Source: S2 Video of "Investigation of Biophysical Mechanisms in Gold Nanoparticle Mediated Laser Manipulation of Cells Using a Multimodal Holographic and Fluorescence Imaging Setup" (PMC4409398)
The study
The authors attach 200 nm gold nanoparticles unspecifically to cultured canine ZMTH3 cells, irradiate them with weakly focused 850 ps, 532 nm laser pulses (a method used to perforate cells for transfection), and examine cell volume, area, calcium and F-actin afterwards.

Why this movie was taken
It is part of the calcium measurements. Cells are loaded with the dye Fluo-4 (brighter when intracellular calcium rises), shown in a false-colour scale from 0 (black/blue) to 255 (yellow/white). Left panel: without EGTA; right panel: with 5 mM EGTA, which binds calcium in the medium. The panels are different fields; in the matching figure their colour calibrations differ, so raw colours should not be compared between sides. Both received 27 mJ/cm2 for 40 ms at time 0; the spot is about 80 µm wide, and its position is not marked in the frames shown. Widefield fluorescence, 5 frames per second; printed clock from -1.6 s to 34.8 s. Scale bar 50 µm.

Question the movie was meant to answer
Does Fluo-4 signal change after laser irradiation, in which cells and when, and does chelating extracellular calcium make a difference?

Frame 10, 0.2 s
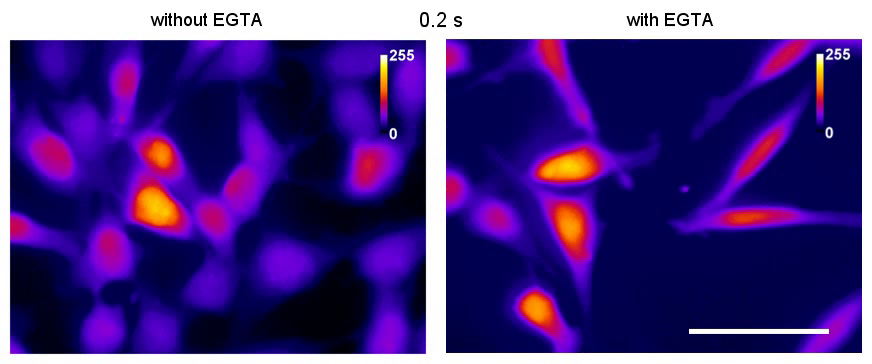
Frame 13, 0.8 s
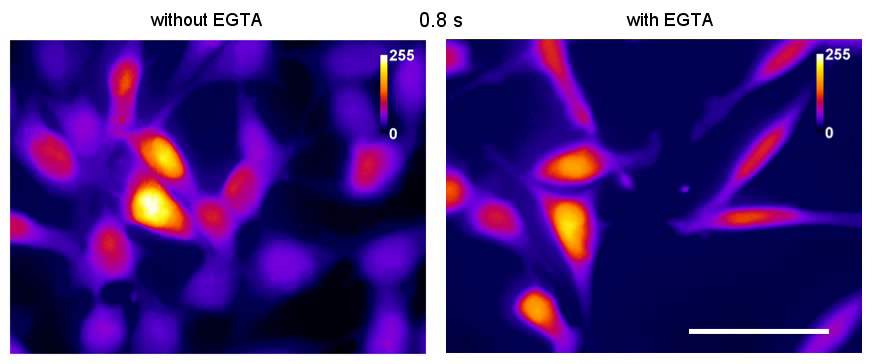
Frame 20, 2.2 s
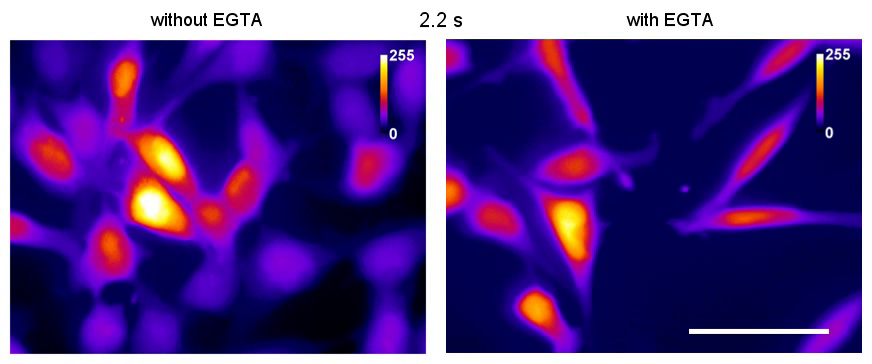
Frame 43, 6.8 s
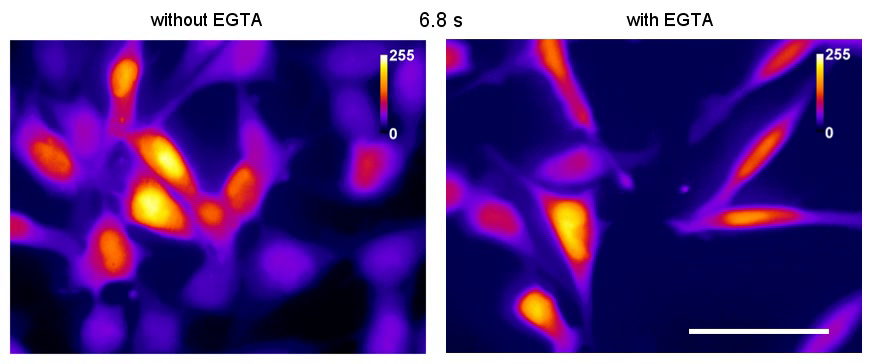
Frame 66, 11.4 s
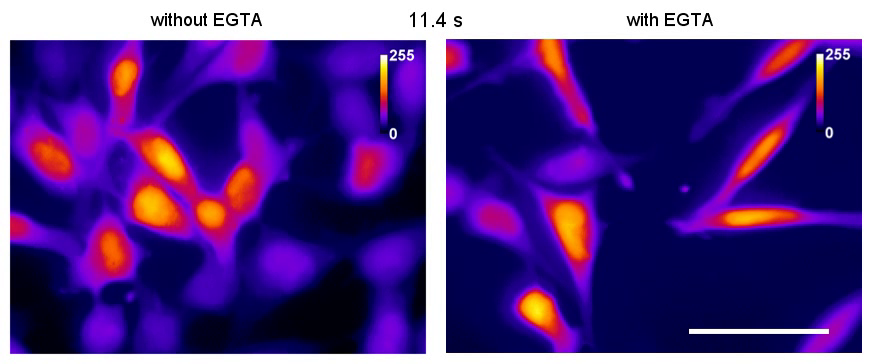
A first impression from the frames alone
An irradiated cell in EGTA rises within 0.2 s, then loses most of its Fluo-4 signal starting at the end that brightened most. Seen: the end away from the process brightens most at 0.2 s and fades first. The soma is below its own rest by about 2 s, and soma and process fade together with the outline preserved, while the cell just below stays high for seconds. Inference: the same site may be the entry or release point and then the leak. Established: Fluo-4 without calcium is nearly dark, so EGTA entering a pore would dim the cell even if no dye left. Dye loss and intracellular chelation are therefore not separated, and the dimming alone does not prove failed resealing.

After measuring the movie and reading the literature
One laser-hit cell in EGTA loses dye signal
In a calcium-chelating medium, one of four promptly responding laser-hit cells brightened and faded first at the same end and lost about 70% of its calcium-dye signal, too much for bleaching, but the movie cannot say whether dye left, chelator entered, or where the membrane opened.

What would settle the cause cannot be run here: there is no second dye, no propidium iodide, no map of the gold and no return of calcium. This is one cell.

What is seen is sound. In EGTA, one of four promptly responding cells rose to 1.31 of rest at 0.2 s, was below rest from 1.2 s, stood at 0.80 at 2.2 s and 0.60 at 4.6 s, and ended at 0.29. The end away from the process rose first, to 1.67, and returned to rest first, at 0.8 s against 1.4-1.8 s at the other end. The thin process lagged instead of fading with the soma.

The paper plots the averaged fall in Fig 6b and its caption blames bleaching. For this cell bleaching is too slow: four little-responding sites without EGTA stayed within 0.86-1.26 for 35 s, and its three responding neighbours doubled or tripled. The paper's own second idea, EGTA entering through perforations, fits better. S1 Fig shows propidium iodide strong in one cell and faint in others within one spot at the same dose, so one badly opened cell is ordinary. A rough calculation allows chelation alone to give the floor seen, but does not prove it.

The local part of the idea weakened when I tested it on other cells. I had taken the reversal of the end-to-end gradient as a sign of a sink at the first end. Two bright cells without EGTA show it too, 1.45 to 0.84 and 1.11 to 0.91, while still several times above rest. A travelling calcium rise can therefore give the order. What stays particular is that the first end dropped below rest while the other was above, and by a 3% margin that lasted a single frame. There was also a small change in sharpness and position.

The link to EGTA is suggestive only. A deep early fall occurred in 1 of 4 responders with EGTA and 0 of 8 without; 3 of 4 against 0 of 8 finished below rest, counted after looking, in two different fields. One very dim spot without EGTA also fell, to 0.69. The other movies use neither dye nor chelator.

Dye loss and failed repair in EGTA, store release in EGTA and laser-started waves are known. What is left is one clear example that a sub-baseline Fluo-4 signal here should not be called bleaching without a co-dye. Where the membrane opened remains open.

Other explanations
1. Photobleaching, as the caption says. Against, for this one cell: four unresponsive or barely responsive no-EGTA sites (4, 8, 16, 18) stayed within 0.86-1.26 for 35 s, and one distant EGTA cell was 1.00 at 4.6 s. Bleaching by the pulse itself would not follow a brightening and a seconds-long fall. Under 5% as main cause; it may contribute to the late values of others.
2. Focus or movement. For: sharpness dipped 28% by 4.6 s and centroid drifted about 4 px. Against: neighbours did not dim, and all soma positions reached the same 0.3 floor. About 5% as main cause of the depth.
3. Calcium wave with ordinary removal. It explains the spatial order as well as a local pore does, since N0 and N1 without EGTA also reversed. About 45% for the order; under 5% for the depth.
4. Dye efflux without EGTA entry. About 15%. No plume was seen, but widefield at 5 Hz would hardly show one, so this is no evidence against.
5. Uneven laser dose. Laser frame saturated over the soma: not testable.
6. Uneven starting calcium or nucleus/cytoplasm dye distribution shaping the end ratios. Not testable without a co-dye; about 10% for the order.

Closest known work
Nearest: PMC4409398 (source, opened): same cell and dose, averaged sub-baseline signal plotted, EGTA inflow already proposed. Left as new: one cell's end-first order, and that bleaching cannot account for this cell.
PMC4197445 (opened at passages): cut Dictyostelium lose CytoRed for about 3.5 s; 82% fail to repair in 1 mM EGTA. Differs: calcium-insensitive dye, mechanical cut, amoeba.
PMC7247012 (opened at passages): electroporated cells still show a calcium-dye rise in EGTA, from stores; dye leak suspected in damaged cells. Differs: method, no end-first fading in passages read.
PMC2324058 (opened at passages): femtosecond hit starts a calcium wave across a COS cell. Differs: no sub-rest fall in passages read.
PMC10308995 (opened at passages): gold photoporation of HeLa, resealing 28.6-163.8 s by voltage dye. Differs: no Fluo-4 or spatial order in passages read.
Nine searches gave no same result; only titles and abstracts of the open collection are searched.

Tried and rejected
Bleaching as the main cause. Gradient reversal as proof of a local sink: rejected, because N0 and N1 without EGTA reverse too. Masks for N2, N6 and N13 covered 2,400-4,600 px and probably joined cells, so I do not use their end ratios. Dye plume beside the tip: nearby glow only. Laser frame as dose map: saturated. Dark patch without EGTA as an emptied cell: dark before the laser. A very dim no-EGTA site (F0 14) reached 0.69 after 2.25; it is late and noisy, but it is a fall below rest without EGTA. Kinetic fits cannot separate dye loss from chelation.

